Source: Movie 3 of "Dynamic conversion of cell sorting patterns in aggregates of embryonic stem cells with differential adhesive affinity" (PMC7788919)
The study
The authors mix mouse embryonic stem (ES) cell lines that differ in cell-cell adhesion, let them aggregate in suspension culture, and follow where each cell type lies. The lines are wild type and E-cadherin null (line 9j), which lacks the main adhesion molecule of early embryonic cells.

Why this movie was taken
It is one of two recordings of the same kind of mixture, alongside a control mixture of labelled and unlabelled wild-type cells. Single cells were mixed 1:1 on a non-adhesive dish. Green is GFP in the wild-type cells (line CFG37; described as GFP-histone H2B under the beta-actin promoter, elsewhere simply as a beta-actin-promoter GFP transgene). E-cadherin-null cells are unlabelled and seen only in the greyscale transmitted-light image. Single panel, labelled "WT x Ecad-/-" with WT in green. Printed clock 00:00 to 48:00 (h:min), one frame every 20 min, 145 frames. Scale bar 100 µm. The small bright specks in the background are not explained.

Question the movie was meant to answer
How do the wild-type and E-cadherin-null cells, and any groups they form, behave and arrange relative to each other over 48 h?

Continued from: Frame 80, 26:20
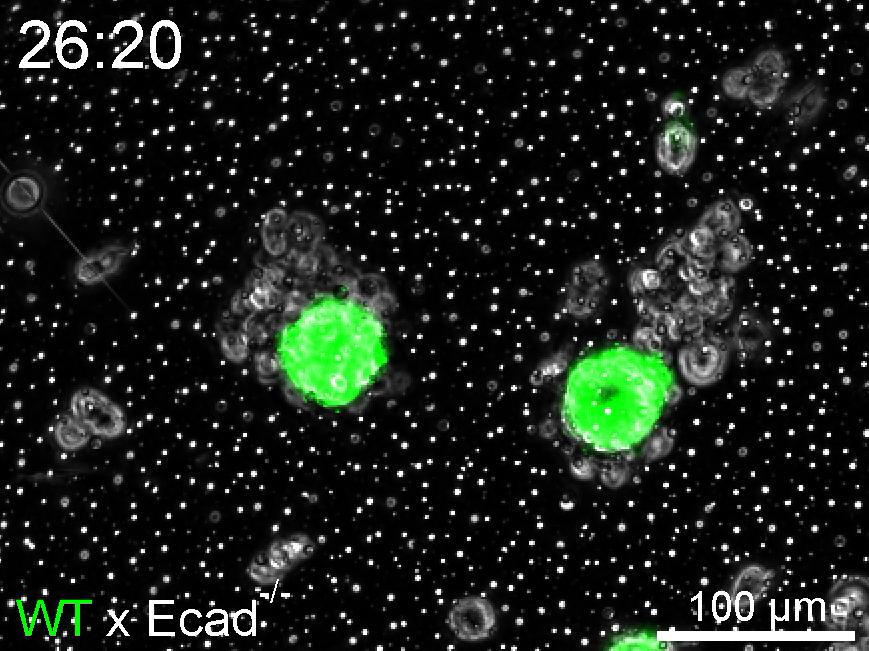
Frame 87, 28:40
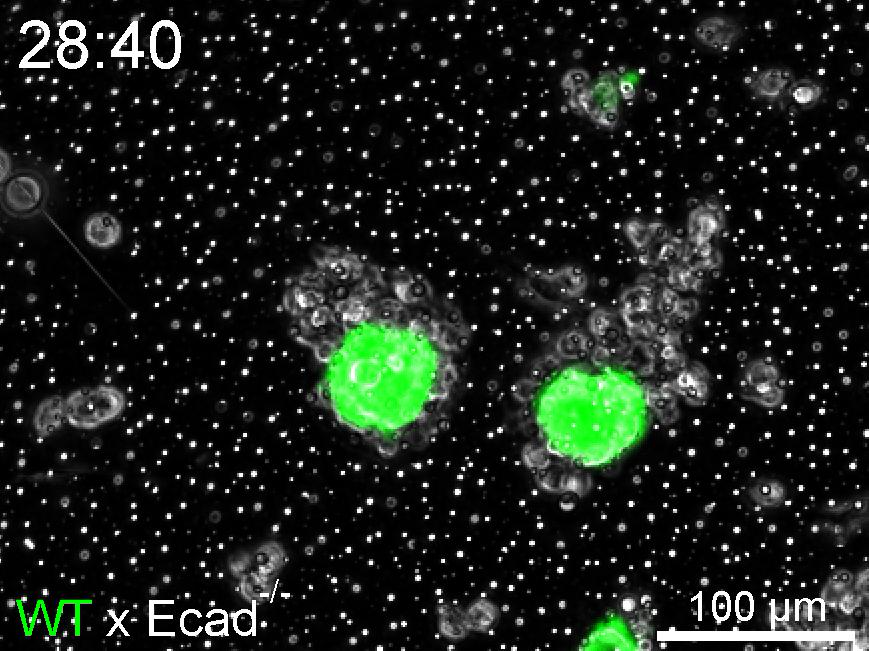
The two aggregates close to about 110 µm between core centres, and the right wild-type core appears to lose a cell. A single-cell-sized GFP-positive bud projects from it toward the null raft at 26:40, is round on a narrow neck by 27:00 and is drawn to a point beside null cells at 27:20. At 27:40 the core edge is smooth, and only a dim GFP speck about 6 µm across lies some 15 µm off it, close to where the bud was. By 28:20 a similar speck sits on a refractile cell in the raft. Probably a wild-type cell was extruded, pinched off and died or broke up among the null cells; an intact cell drawn back into the core, leaving only a fragment, is less likely but possible. Wild-type retention is therefore strong but not absolute. The core's GFP-poor spot vanishes within 20 minutes of 26:20, again unlike a stable cavity.

The left core forms notches and points that also smooth out by 28:40. Its null cells, confined mostly to one flank at 27:00, extend around the opposite shoulder by 28:00 and still do at 28:40, though part of the core stays bare. Null cells can therefore partly cover the core, but earlier enclosures did not last. The right raft opens into strands without losing contact.

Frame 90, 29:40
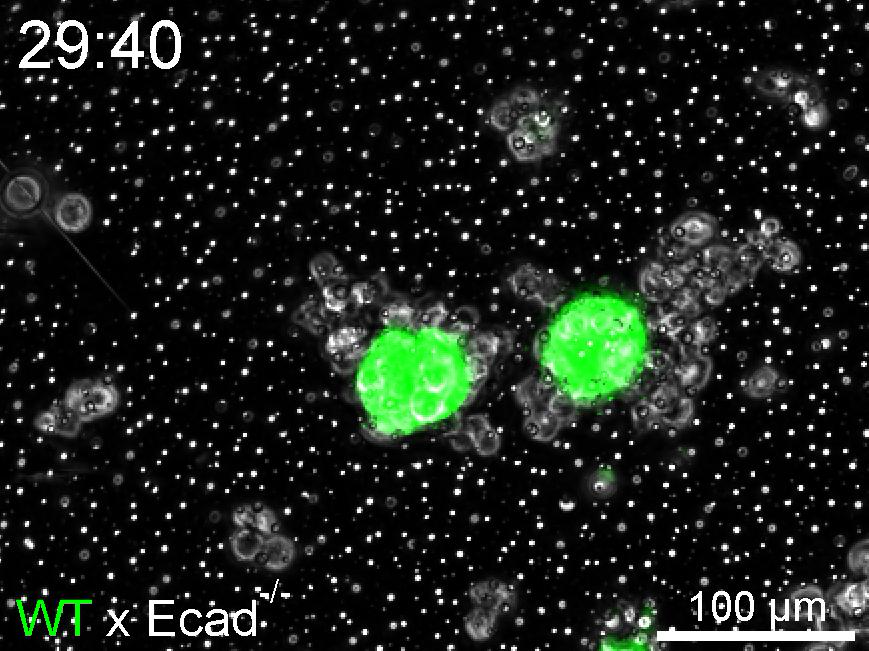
The wild-type cores keep their cells together as they move, but the right one now seems to shed a damaged cell. A refractile cell sits against its lower edge at 29:00. By 29:20 the core has pulled away from that spot, leaving behind a refractile body with patchy GFP. This is probably a dying wild-type cell that had lost its contacts, which would limit retention to healthy cells, though a GFP-negative cell carrying debris is possible.

The same core loses its notch and is nearly circular by 29:40, having moved about 35 µm toward its null raft, which now lies along its flank. It also comes up to an unlabelled pair that had been free. Pulling through null contacts could drive this, but so could drift.

The left core instead develops a notch. Its null cap breaks into clumps and strands, exposing more of its lower edge, so the shoulder coverage seen at 28:00 was again partial and changeable. The cores are closer, but neither they nor their fringes have clearly joined.

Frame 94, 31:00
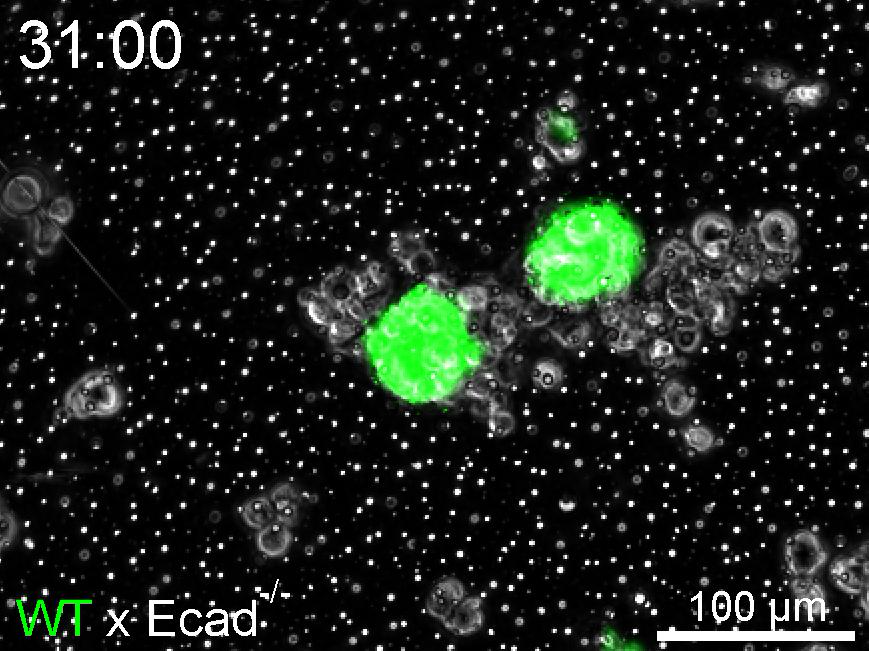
The two aggregates now appear to be joining through their null cells, while the wild-type cores stay apart. Fringe cells crowd the gap by 30:00, and by 31:00 an open bridge of unlabelled cells runs from the left core to the right raft. Overlap could exaggerate some contacts, but the bridge suggests that weak null-null adhesion can link aggregates. Core-to-core E-cadherin binding would require the wild-type surfaces to meet. Core spacing changes little overall, so the bridge is not clearly pulling them together.

The right core moves nearly 50 µm, mostly between 30:20 and 31:00, leaving null cells along its lower side and its upper edge bare. The left core loses its notch by 30:00 but is angular again by 31:00, still as one mass.

The patchy-GFP body shed earlier fades and is no longer distinct at 31:00, so its fate is unknown. In the small free group above, a GFP patch grows clearer from 30:20; a cell turning into focus or dying could explain this.

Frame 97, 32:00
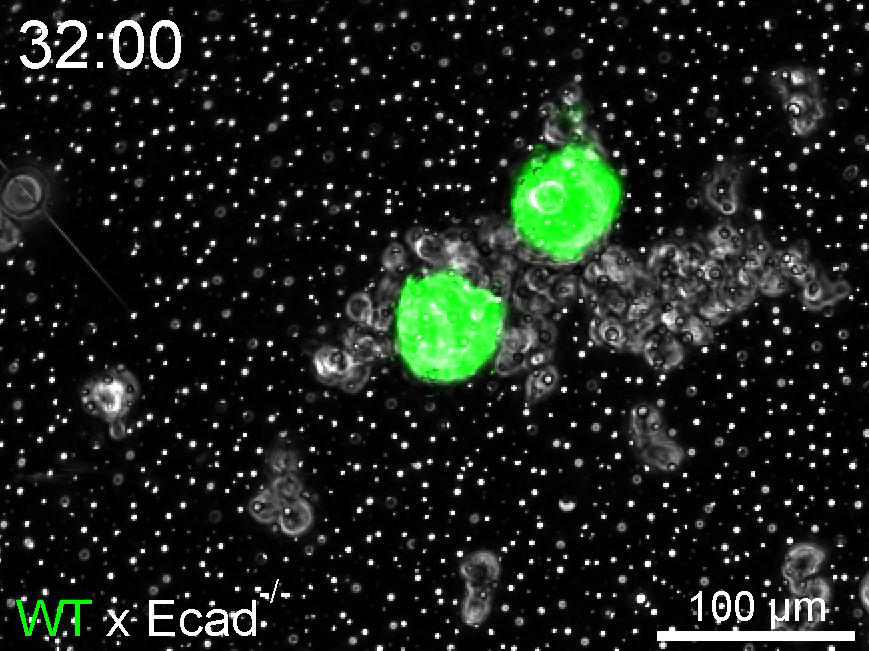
The null-cell bridge has lasted the hour, which strengthens the case that the two aggregates have joined through null-null contacts while their wild-type cores stay separate. Null cells now crowd the gap and spread over the left core's upper shoulder. Core centres come only about 7 µm closer, so any pull through this loose material is weak or mostly lost as cells rearrange.

The right core moves nearly 30 µm away from its raft's broad side, which gathers into a continuous mass still joined at the core's lower edge. The core meets the small free group by 31:40, apparently through unlabelled cells; that group's GFP patch becomes dim and ragged and is still outside at 32:00, fitting a damaged cell better than a healthy recruit. The left core is notched and pointed until 31:40, then rounder by 32:00, again recovering as one unit.

A round outline inside the right core at 32:00 could be a rounded or overlying cell, or a fluid space. Below the raft, two free null cells separate, then rejoin, showing how reversible their adhesion is.

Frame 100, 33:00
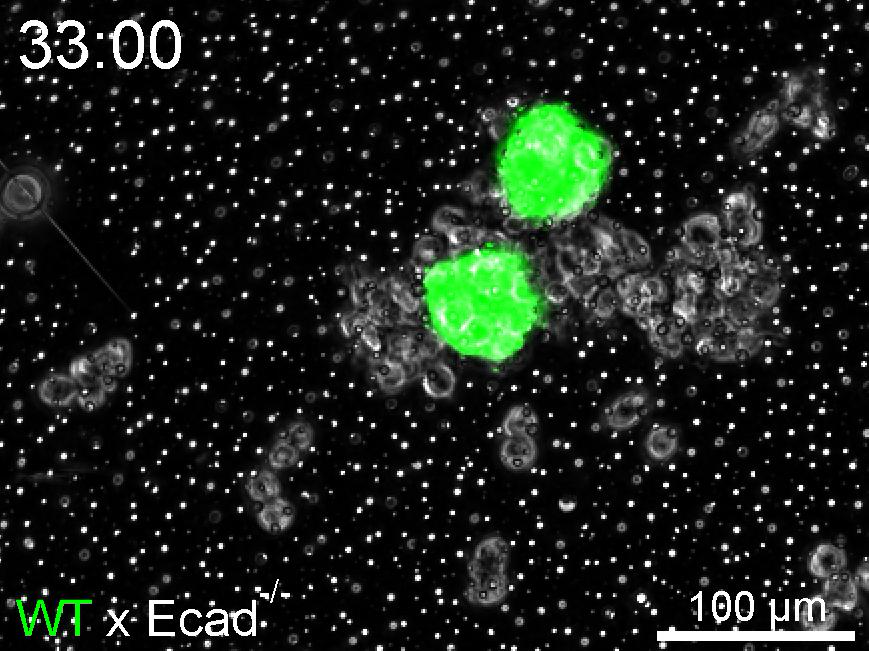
The two wild-type cores keep moving as a loosely linked pair, with null cells still between them, and the gap is narrowing. Each shifts about 20 µm, but nearly at right angles: the left core advances toward the right one, while the right core moves mainly sideways and only slightly away. Their centre spacing therefore falls from about 87 to 78 µm, most of it after 32:40. The null bridge may transmit some pull, or the left core may crawl; one shared drift would not move them in such different directions. A narrow gap keeps the cores from fusing.

The right core moves over the spot where the damaged-looking GFP patch lay. It forms a point there by 32:20, then a lobe that smooths by 33:00. The patch may have been taken in, or the core may simply cover it. The round outline in this core fades by 33:00 while another appears near its edge, favouring changing or overlying cells over one cavity.

Null cells gather on the left core's far flank, and the raft bunches up behind a narrow neck. A pair has probably been shed from the left core's vacated lower flank.

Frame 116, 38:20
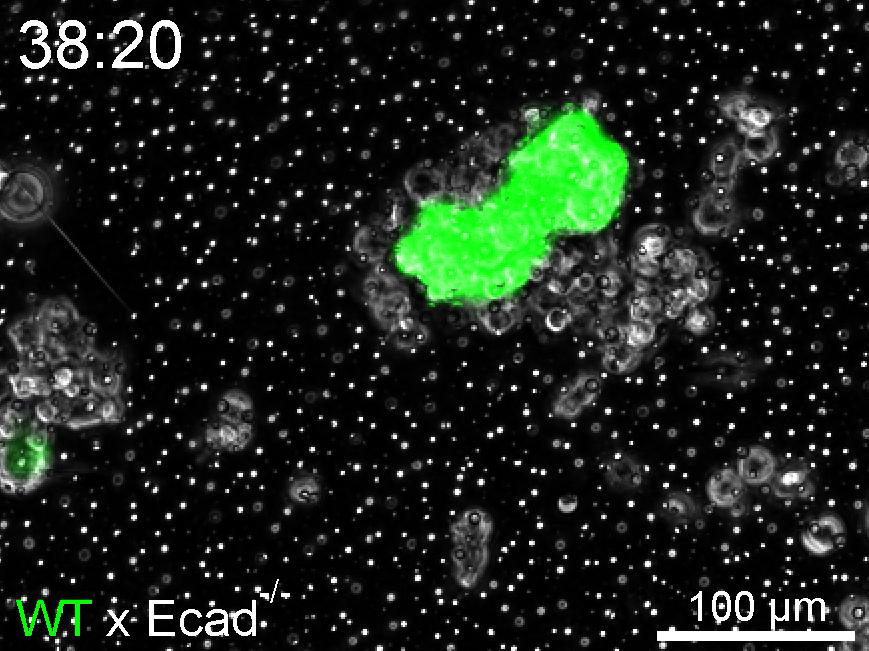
The two wild-type cores have fused, so the null cells between them only delayed the joining. The cores stay about 75–85 µm apart, centre to centre, through 36:40, with unlabelled cells in the narrow gap. By 37:00 a GFP-positive neck about 18 µm wide, one or two cells across, links them. By 38:20 it is about 40 µm wide and the joined mass is some 15 µm shorter, which argues against overlap in projection. Probably the loosely held null cells shifted until wild-type surfaces touched. New E-cadherin contacts could then recruit neighbouring cells, while surface tension widened the neck, as in coalescing liquid drops. Fusion is incomplete: the mass is still waisted.

Null cells are not visibly enclosed in the join. They now lie mainly in the two hollows beside it, with the raft along one flank, so the side-by-side arrangement persists and much wild-type surface is still bare. A mostly unlabelled group with a dim GFP-positive patch at its edge has also entered the field, still separate.

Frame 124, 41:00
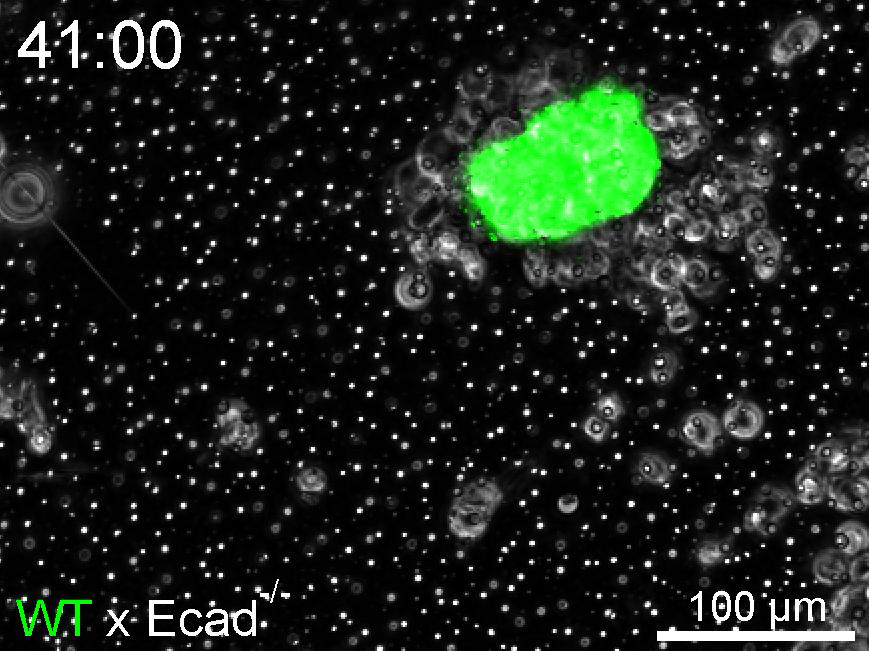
The fused wild-type core is relaxing into one compact body, as expected of cohesive, fluid-like tissue. Its waist fills from about 40 µm to 60 µm by 40:40, while its length falls from about 130 to 110 µm, leaving an oval less than four hours after the neck first appeared. Small corners smoothed within tens of minutes; joining whole cores takes longer, probably because many cells must exchange neighbours. Tilting could exaggerate the shortening. By 41:00 a shallow notch and corner return, so rounding is incomplete.

Null cells lose the hollows beside the waist but are not visibly trapped in the join. Part of the free null group beside the core appears to join the raft by 39:40. By 41:00 loose null clumps border most of the core, perhaps because merging reduced its exposed surface as well as through recruitment. Stretches remain bare, and earlier coverage was temporary, so this is not yet stable envelopment.

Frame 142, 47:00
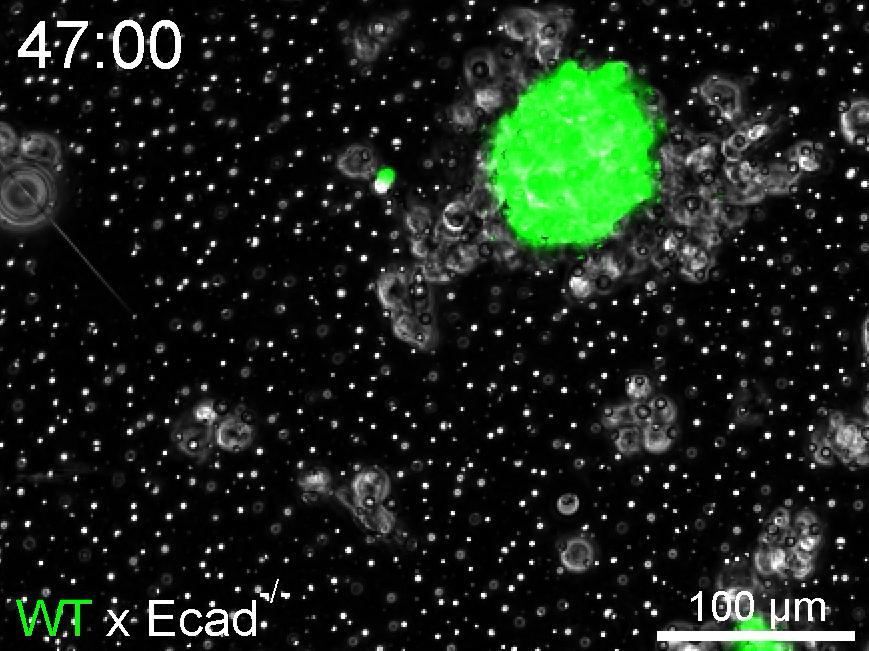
The fused wild-type core has finished most of its relaxation and is now only slightly elongated. The notch and a pointed corner persist at 42:00. Length over width falls from about 1.55 at 41:00 to 1.3 at 43:00, six hours after the neck first appeared, and to about 1.2 by 47:00. Wild-type cells have probably rearranged, with E-cadherin contacts and surface tension driving the rounding; rotation may contribute. Its projected area does not shrink but rises by about 15% between 42:20 and 47:00, so growth, recruitment or flattening probably goes on at the same time. A cell-sized GFP-positive lobe stands out from the upper shoulder from 44:40, and the upper edge is still knobbly at 47:00, so the surface is not settled.

Null cells again fail to form a stable coat. Their clumps loosen into strands and regroup on both flanks, leaving parts of the core bare, so the groups stay joined side by side.

A small GFP-positive body with a refractile part lies off the core at 45:40, close beside it at 46:20 and farther away by 47:00, near an unlabelled cell. It may be a dying wild-type cell; its origin is not visible. Another GFP-positive group, at the field's lower edge from about 44:00, remains separate.

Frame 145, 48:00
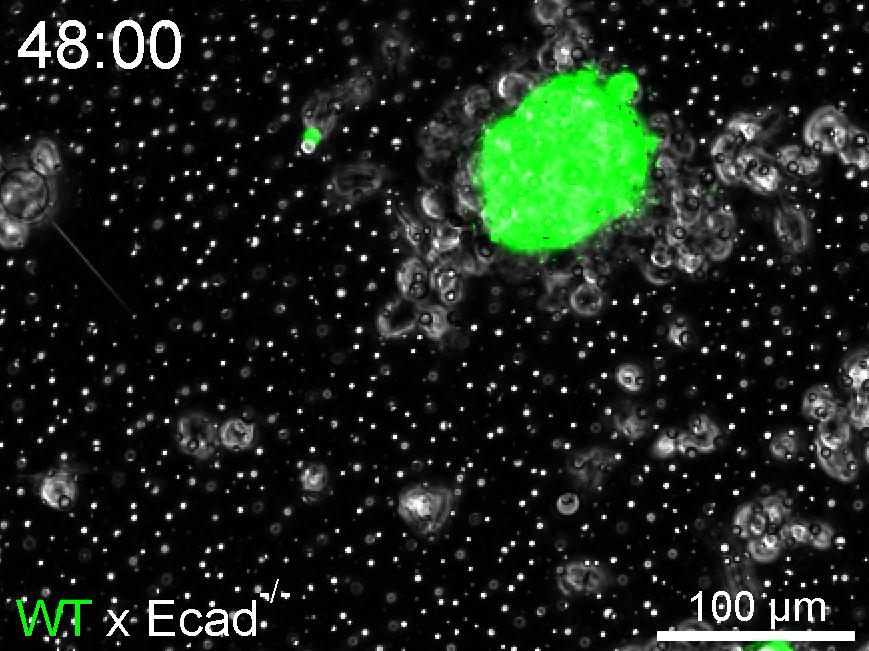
The movie ends with the populations segregated but still joined: wild-type cells form one cohesive core, and null cells form loose, changing clumps against it. The core stays about 90 µm across, so relaxation has largely levelled off. The GFP-positive lobe on its upper shoulder is a rounded, cell-sized bud at 47:40 and is still attached at 48:00. It resembles the 26:40 bud, which ended as a dim speck off the core, so this may be another cell being extruded, or one dividing; its fate is unknown.

Null cells line more of the core's left flank, while the right-hand fringe opens into strands and the lower edge stays sparsely covered. A free null group changes shape and splits by 48:00. Thus 48 h brings local, reversible coverage rather than a stable coat, consistent with weak adhesion without E-cadherin.

The small GFP-positive body drifts farther away near unlabelled cells. Its refractile part always lies on the same side, so both signals probably come from one small, possibly dying cell, displaced between channels.

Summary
Wild-type and E-cadherin-null ES cells sort through differences in how long their contacts last. Mostly rounded single cells and loose groups collide into mixed aggregates (00:00–02:40). Wild-type cells stay together where they meet, forming joined patches by 04:20 and compact cores by 10:00, probably through E-cadherin contacts and cortical tension. Unlabelled, presumably null, cells also adhere, but as open clumps that stretch, detach and rejoin at the core surfaces. Apparent enclosure of the right core at 10:00 does not last.

From 15:20 to 29:40 the cores deform and recover as units, while null cells redistribute along their flanks. The aggregates approach, mainly because the left one moves: core spacing falls from about 190 µm at 25:00 to 93 µm at 29:40. Null cells bridge them by 31:00 and still occupy the gap at 36:40. A wild-type neck joins the cores by 37:00, and the fused core is only slightly elongated by 43:00–44:00. At 48:00 one cohesive wild-type core, about 90 µm across, carries a loose, incomplete null fringe.

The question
This movie answers the question clearly for arrangement, but only partly for cause. Wild-type and null cells segregate into adjoining domains: wild-type cells form compact, fusing cores, and null cells form loose, changing groups beside them. Early sorting shows at 04:20–10:00, lopsided attachment at 15:20 and 25:00, bridging at 31:00–32:00, fusion at 37:00–44:00, and the incomplete fringe at 48:00. Neither complete separation nor stable envelopment is seen in the two main aggregates, although projection could hide null cells above, below or inside a core. The second recording of this mixture also ends with a compact wild-type core and loose null clumps beside it. In the control mixture, unlabelled wild-type cells compact into the same bodies as labelled ones, so being unlabelled does not explain the looseness. Other work with the same lines found null cells enveloping wild-type cores after two days (PMC3925315), so the side-by-side pattern may be a stage or depend on conditions. The null line also carries about six-fold more N-cadherin (PMC3925315), so attributing sorting to E-cadherin itself still needs a rescued null line.

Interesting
1. The fused core's length over width fell from above 2 at 38:20 to 1.3 at 43:00, six hours after the first neck, and to about 1.2 by 47:00, while small corners smoothed within tens of minutes. This suggests viscous, liquid-like tissue whose relaxation slows with size. I am fairly confident of the fusion, less so of the mechanism. Fusing cores of different sizes in 3D, with and without myosin inhibition, would test it.

2. The right core widened from about 35 µm at 10:00 to 52 µm at 25:00. Two cores about 62 µm across then merged; two such spheres would make one of 78 µm at constant volume, but the fused core is 84–91 µm across. Proliferation, recruitment or flattening could explain this, and brighter GFP may exaggerate it. Confidence is moderate for widening and low for growth; volume imaging and EdU labelling could separate these.

3. A cell-sized bud on the right core at 26:40 was gone by 27:40, leaving a dim GFP speck among null cells, and a damaged-looking body was left behind at 29:20. Another bud was attached at 48:00. Cores may extrude single cells despite E-cadherin, perhaps dying ones. Confidence is low to moderate; tracking nuclei with a death reporter, and acutely blocking E-cadherin, would test this.

